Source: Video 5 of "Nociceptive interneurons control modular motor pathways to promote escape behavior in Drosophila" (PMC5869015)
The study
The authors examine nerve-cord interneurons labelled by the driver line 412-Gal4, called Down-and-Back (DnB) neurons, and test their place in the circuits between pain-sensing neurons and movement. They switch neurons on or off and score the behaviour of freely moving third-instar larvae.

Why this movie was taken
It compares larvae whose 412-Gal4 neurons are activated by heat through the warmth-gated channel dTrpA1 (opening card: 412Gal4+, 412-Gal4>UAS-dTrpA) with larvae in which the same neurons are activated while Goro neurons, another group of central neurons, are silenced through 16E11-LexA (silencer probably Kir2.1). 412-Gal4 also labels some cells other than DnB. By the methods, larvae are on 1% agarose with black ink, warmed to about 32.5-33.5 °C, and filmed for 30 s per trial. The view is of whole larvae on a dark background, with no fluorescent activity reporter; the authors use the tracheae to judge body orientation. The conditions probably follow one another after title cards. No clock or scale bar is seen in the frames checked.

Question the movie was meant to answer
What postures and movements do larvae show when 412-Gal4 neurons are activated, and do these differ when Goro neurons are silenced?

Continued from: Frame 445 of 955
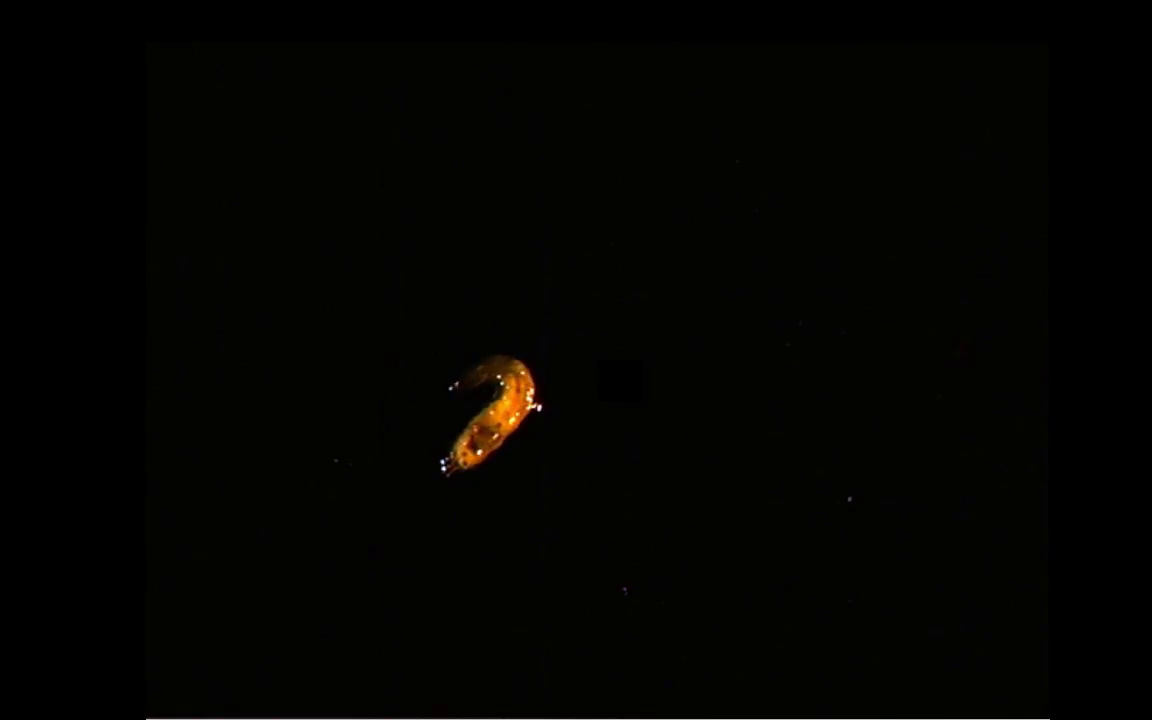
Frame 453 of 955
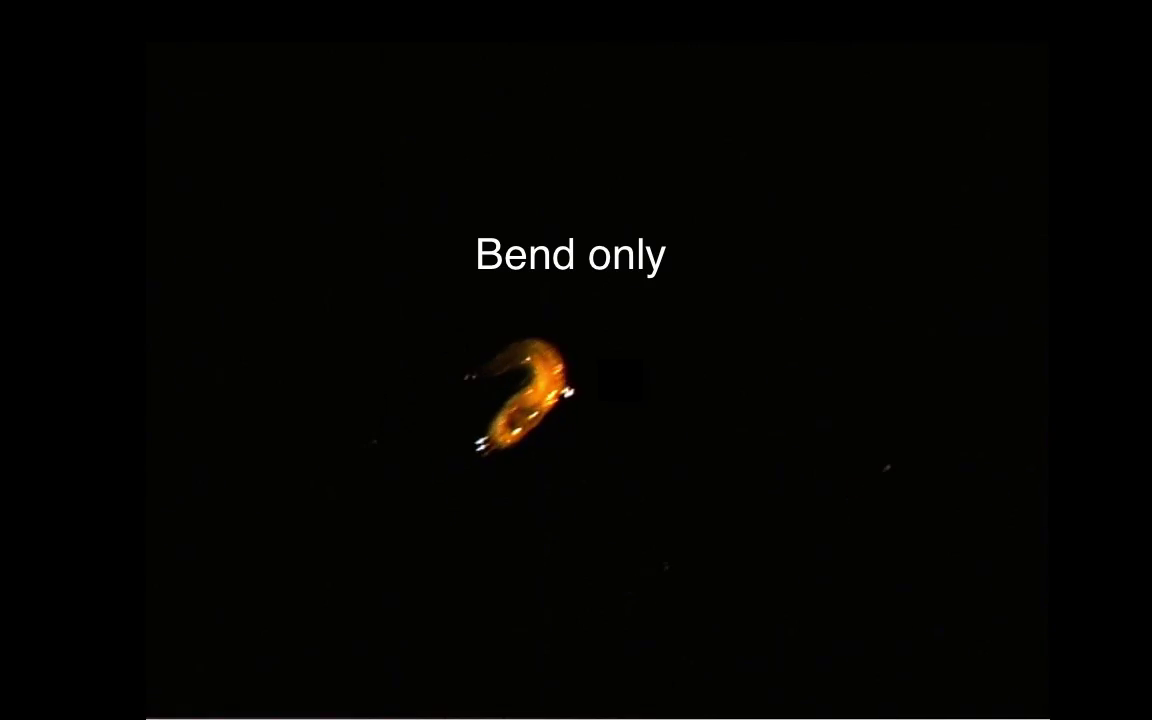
The presumed Goro-silenced larva holds its bend without rolling over this short interval. The front half stays hooked, so muscles along the concave flank are probably still contracted, and the head reaches slightly farther around while the rear stays nearly straight. The larva and the background specks shift together by about the same amount, which means the dish or view moved and the animal did not travel sideways. The dark patch in the rear keeps its place between the flanks, arguing against a turn of that half about the long axis.

The authors now label this behaviour "Bend only", their own scoring of the bout. It fits the idea that 412-Gal4 neurons can recruit bending by a route that does not need normal Goro output, while rolling needs more. The hook is still less symmetrical than the Goro-intact larva's tight C, and a few frames cannot exclude a later roll or an exploratory turn.

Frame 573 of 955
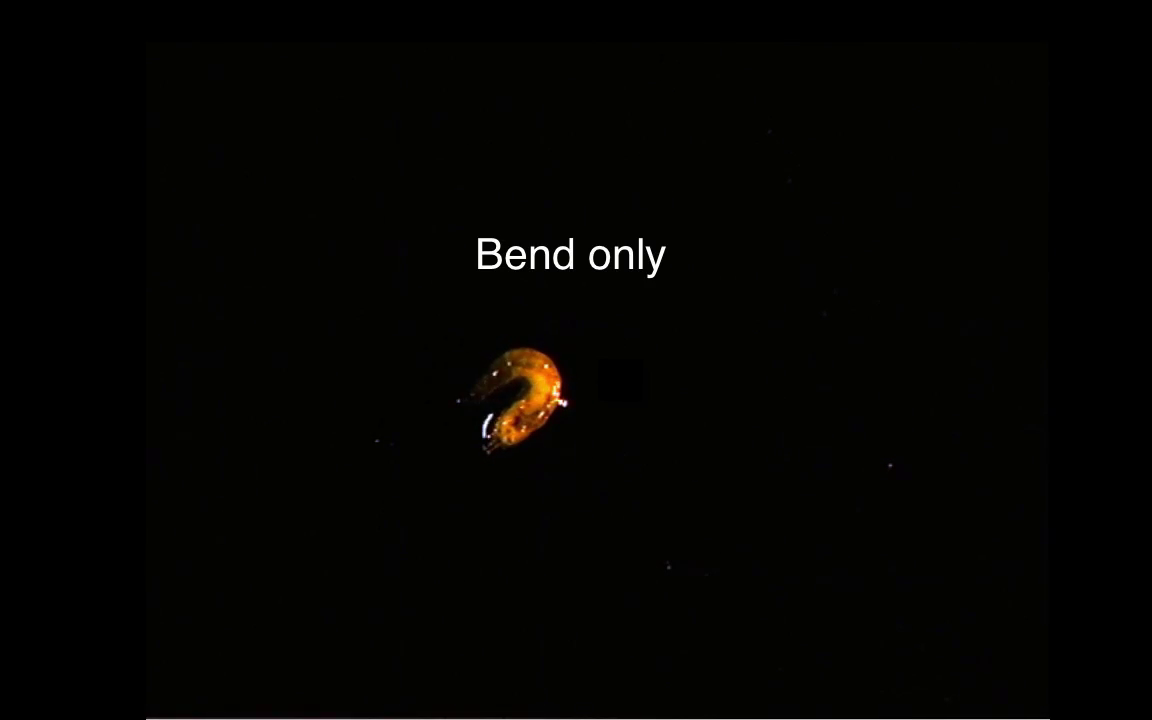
The presumed Goro-silenced larva sustains its bend throughout this interval without rolling away, so the muscles of its concave flank are probably being driven continuously rather than for one brief turn. The same side stays concave, and the tail and convex flank keep nearly the same place against the specks, while the paired posterior projections remain in view. Small shifts in the dark rear markings could reflect slight twisting or gut movement, but the tracheae cannot be followed well enough to measure it.

The bend is not rigid. The head draws in, holds almost still, curls tightest late in the interval, then swings outward into a wider C. Contraction in the anterior segments is therefore probably being adjusted while the mid-body stays flexed.

Such persistence makes an ordinary exploratory turn less likely. It supports 412-Gal4 neurons driving bending without normal Goro output, with rotation failing, though one larva cannot show which labelled cells are responsible.

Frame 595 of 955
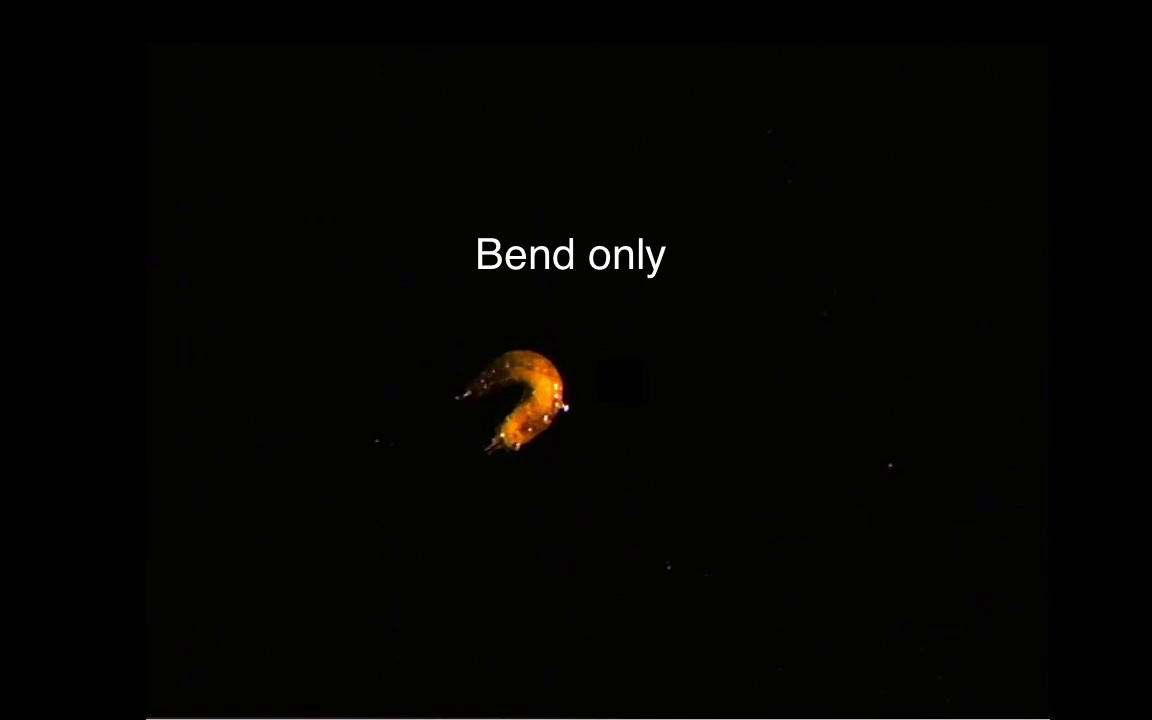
The presumed Goro-silenced larva still holds its C without rolling, so the muscles along the concave flank are probably still under sustained drive from the 412-Gal4 neurons. The head hardly moves. The rear half shifts slightly outward, mostly in the first half of the interval, opening the C a little, as if contraction in the posterior segments has eased while the mid-body stays flexed.

Structures inside and on the animal give the best check on rotation. The two posterior spiracles stay in view at the tail, while the dark rear patch slides toward the convex flank and becomes less distinct. That fits a small twist of the rear, or gut movement, but not a full turn, and there is no sideways travel. The bright droplet at the convex flank says little here, because it also stayed at that edge during the small turn when the bend began, so it probably sits in the wet film beside the larva.

This strengthens the view that bending can persist while rotation fails, but it does not show how completely Goro is silenced.

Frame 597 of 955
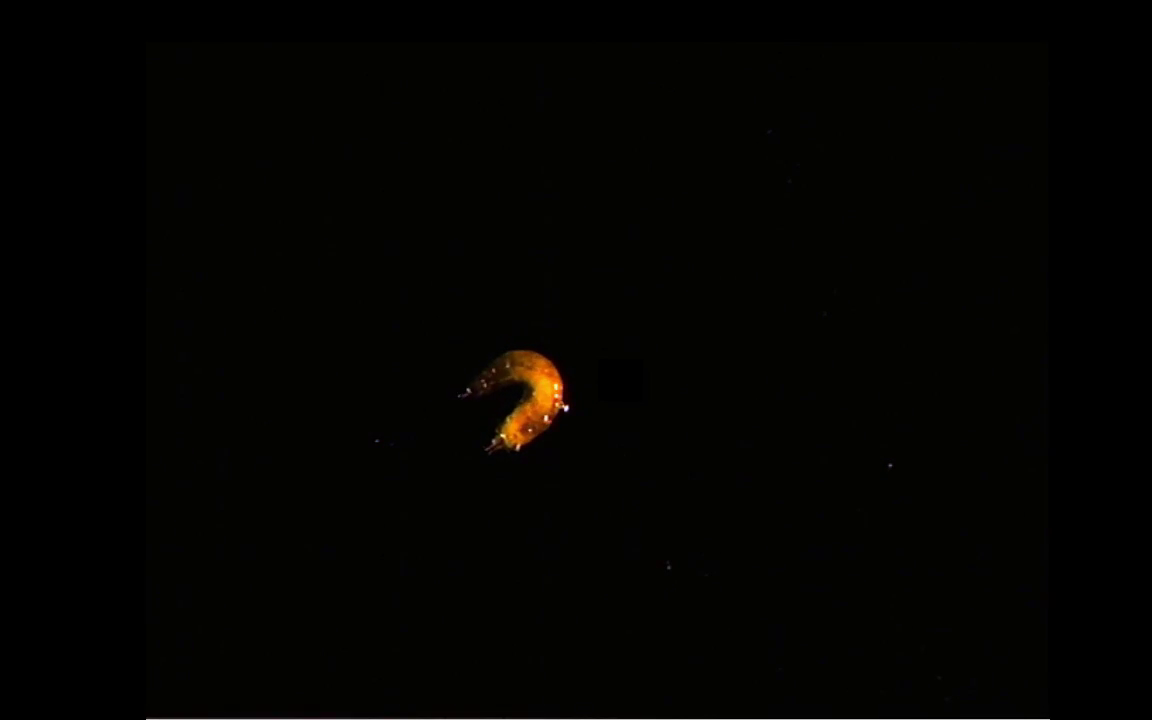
The presumed Goro-silenced larva keeps the same open C, with no roll or release: head, tail and the droplet-like particle on its convex flank all hold their places over these two frame steps. The muscles along the concave flank are therefore probably still contracted, with no sign yet of handing that contraction on around the body, as rolling would require.

The authors' "Bend only" label has gone, but the larva's posture did not change with it, so its removal does not mark the end of the bend. The interval is too brief to add to the case that bending can persist without normal Goro output. The useful test remains whether this larva later straightens and crawls, bends again or rolls, since a late roll would suggest that Goro silencing is incomplete or that another route can drive rotation.

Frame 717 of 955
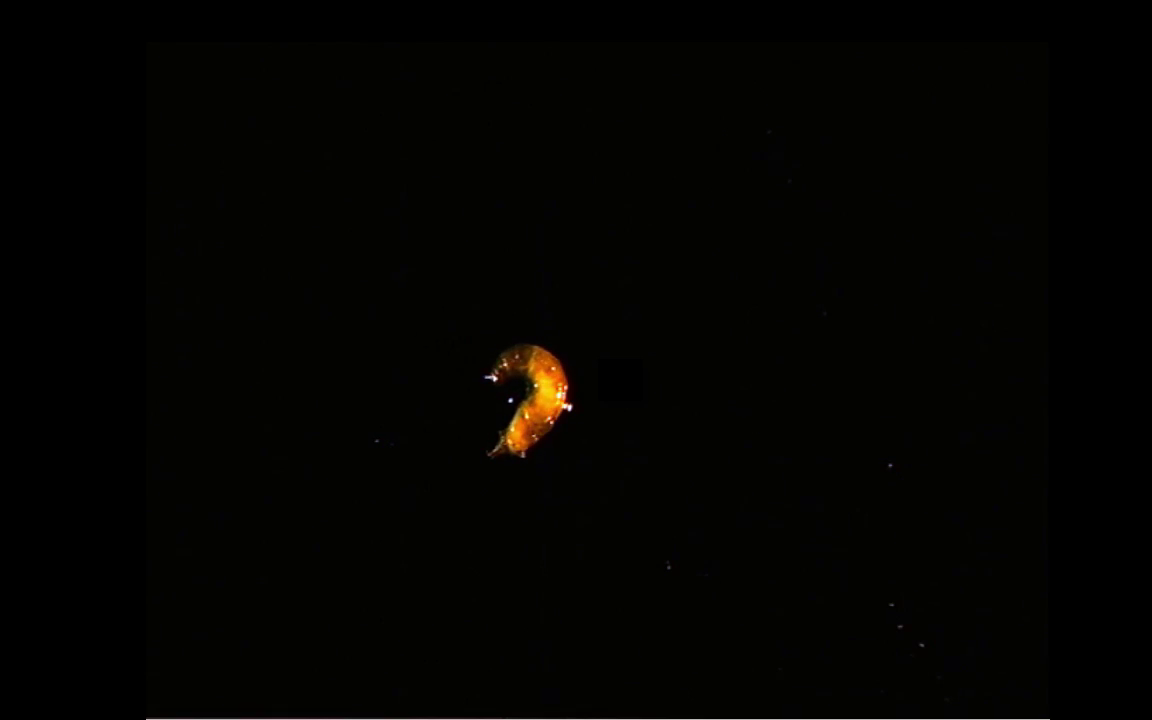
The presumed Goro-silenced larva adjusts its front end within the bend, without rolling. Its head pulls back toward the mid-body in the first third of the interval, then barely moves. The anterior segments become a shorter, blunter hook, so their muscles have probably contracted further, although some tilting of the head could exaggerate this. The mid-body stays flexed and the rear nearly straight. Head and tail end up slightly farther apart, so this is local shortening at the front and not a tighter whole-body C.

The dark rear patch slips farther toward the convex flank while the head is pulling back, which could be a slight twist or gut movement. After that the internal pattern of the rear and the posterior spiracles stay fixed to the end of the interval, so the body is not turning, and there is no sideways travel. Segmental muscles are thus still being adjusted without peristaltic crawling or rotation. This weighs against general paralysis and fits sustained 412-Gal4 drive to bending, with rotation missing when Goro is silenced.

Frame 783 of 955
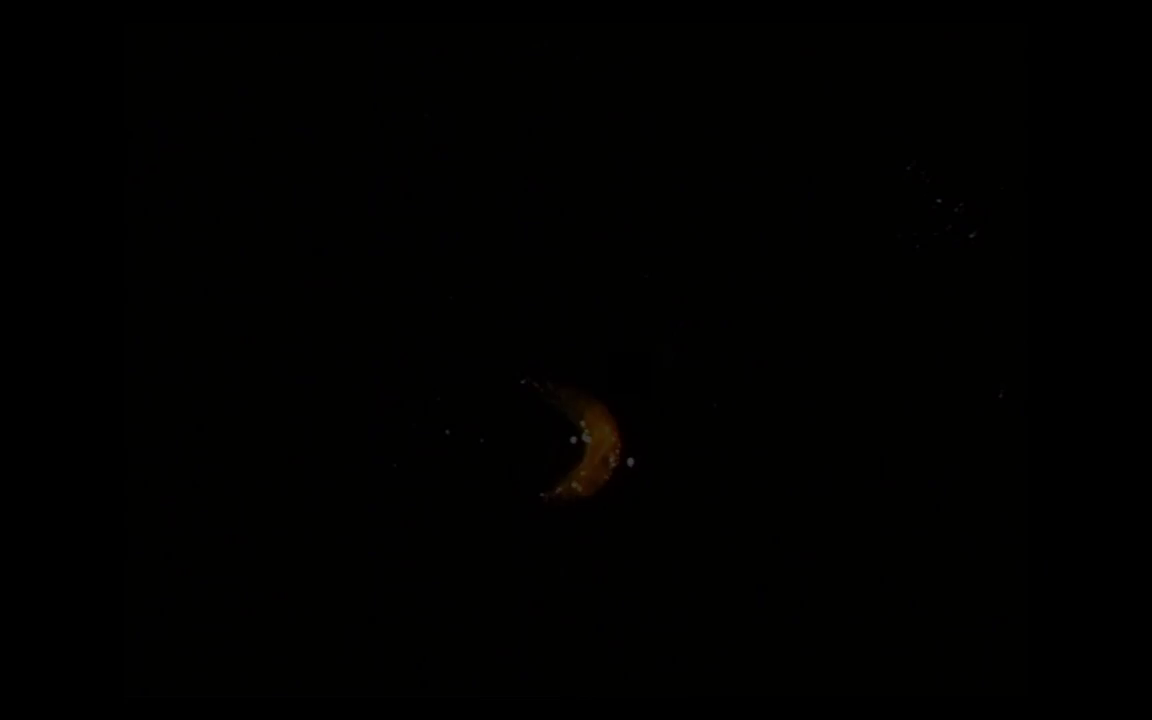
The first presumed Goro-silenced larva keeps its C until its clip fades out, and no roll is seen. It holds almost still, then draws its head farther into the curl, pulling away from a particle that had touched its tip. Anterior muscles on the concave flank probably shorten further, so bending drive has not faded. The tail hardly moves and the posterior spiracles stay in view, arguing against a full turn. The dark rear patch does shift back toward the middle late on, so a small twist remains possible.

The open, more even C at the end belongs to a new clip, since the surrounding specks differ; it is not the earlier larva uncurling or moving sideways. This is probably another animal or trial, presumably still Goro-silenced, though no card here confirms that. Its flexion is spread along the mid-body, resembling a whole-body C more than the earlier front-heavy hook. It may be a second case of bending without normal Goro output, but in this dim view neither head, tail nor tracheae can be assigned, and rolling cannot yet be judged.

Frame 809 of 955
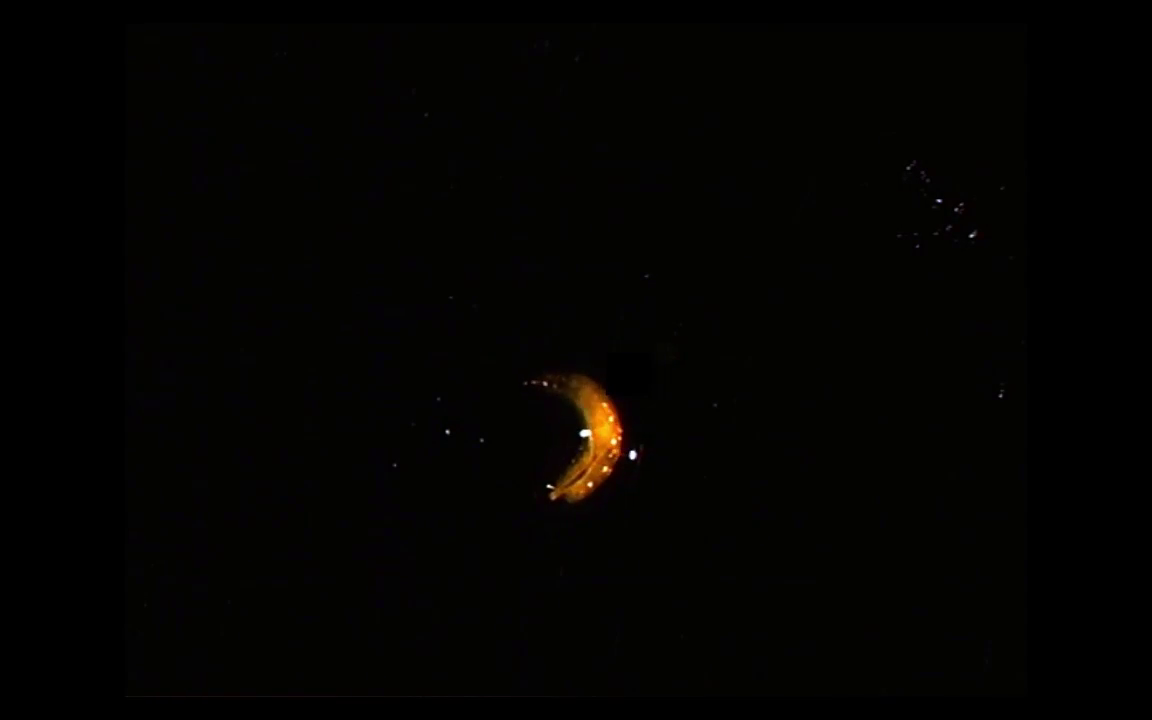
This larva, presumably still Goro-silenced, keeps its C while its body turns partly about its long axis. About midway, over a few frames, the dark line of a tracheal trunk rises from the concave edge of the half nearer the forked end and settles along the middle, and the fork becomes distinct. The fork fits the posterior spiracles, so the tapering opposite end is the head. The same flank stays concave and neither end swings much, so bending drive appears sustained. The turn is too sharp to be the fade-in alone, and the fixed glints from the wet surface are poorer evidence than the trachea.

A turn while one side stays concave means the contraction is probably being passed to different muscles around the body. The back comes up out of the concavity here, the opposite sense to the Goro-intact larva, whose back turned into it. Yet the larva barely travels sideways against the fixed specks, so this could be a twist or a slipping partial roll, and no full turn is seen. If Goro is silenced here, some rotation may survive, through incomplete silencing or another route; roll-triggering interneurons that work independently of Goro are known (PMC13615696). That tempers the simple view that bending persists and rotation fails.

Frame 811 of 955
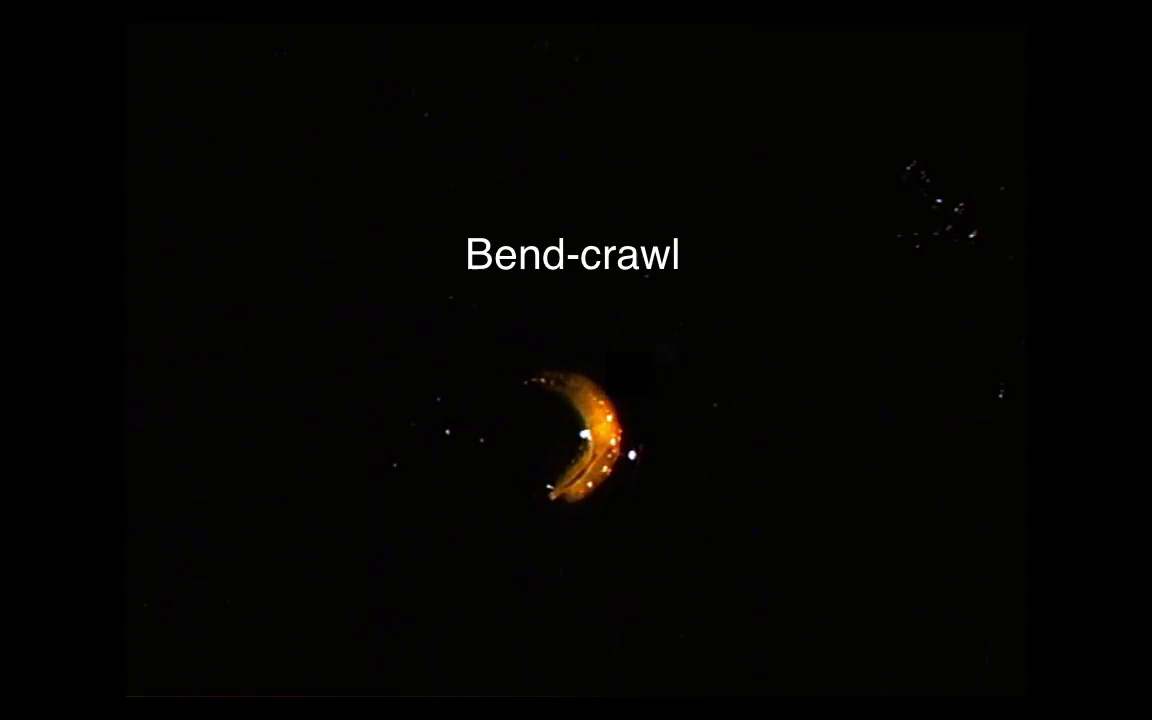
The larva, presumably Goro-silenced, keeps its even C over these two frame steps. The probable tracheal line, the row of glints along the convex side and the forked tail all keep their places, so the partial turn noted earlier does not visibly continue. Muscles along the concave flank are probably still held short by 412-Gal4 drive.

The authors now label this bout "Bend-crawl", a different outcome from the previous "Bend only". The name implies bending followed by crawling without a scored roll, so they probably did not count that earlier turn as a complete roll, though it may still have been a real twist.

No crawling is visible yet. To crawl, the larva would have to release its one-sided contraction and replace it with waves that shorten left and right sides together, segment by segment; in forward crawling these are known to run from tail to head. If that happens, the locomotor circuit can work despite Goro silencing, and the missing roll would not reflect a general motor failure.

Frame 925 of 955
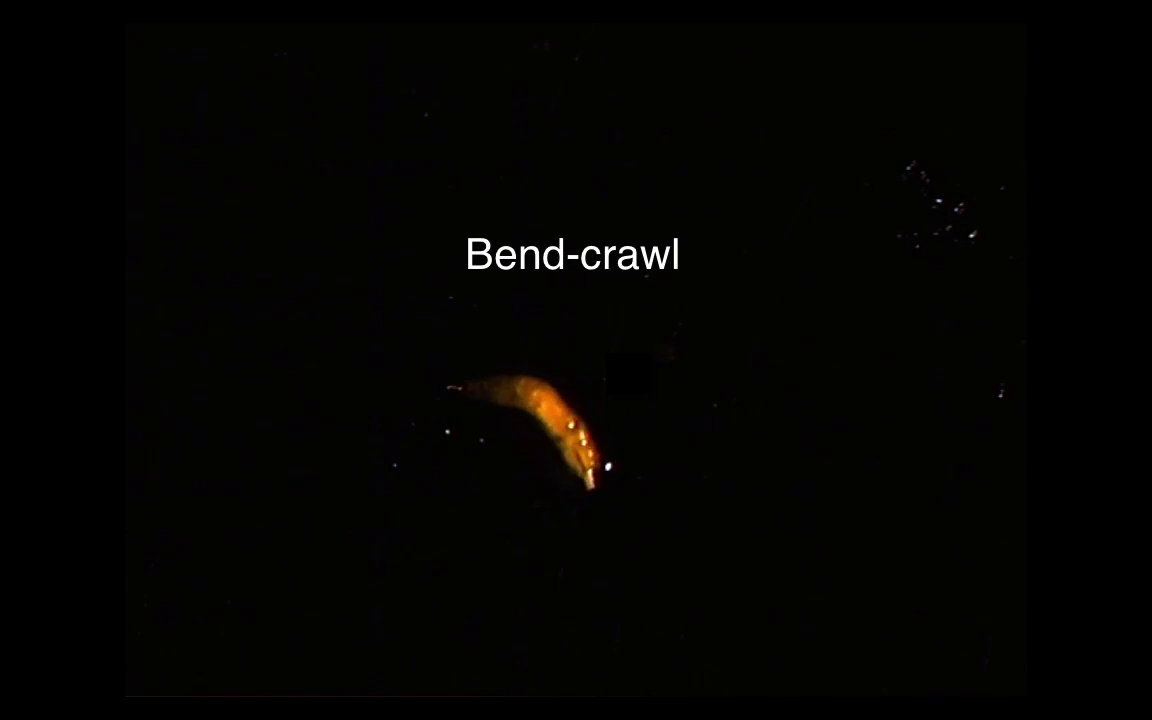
The presumed Goro-silenced larva loosens its C and begins to move off head first. Its head first swings outward, showing a blunt, dark-ringed front that is probably the mouth region, then curls back in. From there it reaches steadily forward past the fixed specks, and the mid-body follows a little way. The front segments lengthen and narrow, probably as their muscles relax and body fluid is pushed into them.

Late in the interval the tail swings outward quickly, leaving a shallow arc. The one-sided contraction set up by the 412-Gal4 neurons is therefore probably giving way to locomotor drive, though the bend has not fully gone. Meanwhile the rear twists to and fro: the tracheal line fades toward the concave edge while the head is swinging, returns to the middle as the head reaches forward, and slides back to the concave edge during the tail swing, when the spiracles are seen end on end. By the last frames the spiracle pair and the dark gap between the trunks come back into view. These are partial turns that reverse, not a full roll.

This supports intact locomotor output despite Goro silencing, making general motor failure an unlikely reason for the missing roll. The tail has not yet been drawn forward, so a complete crawling wave is not shown.

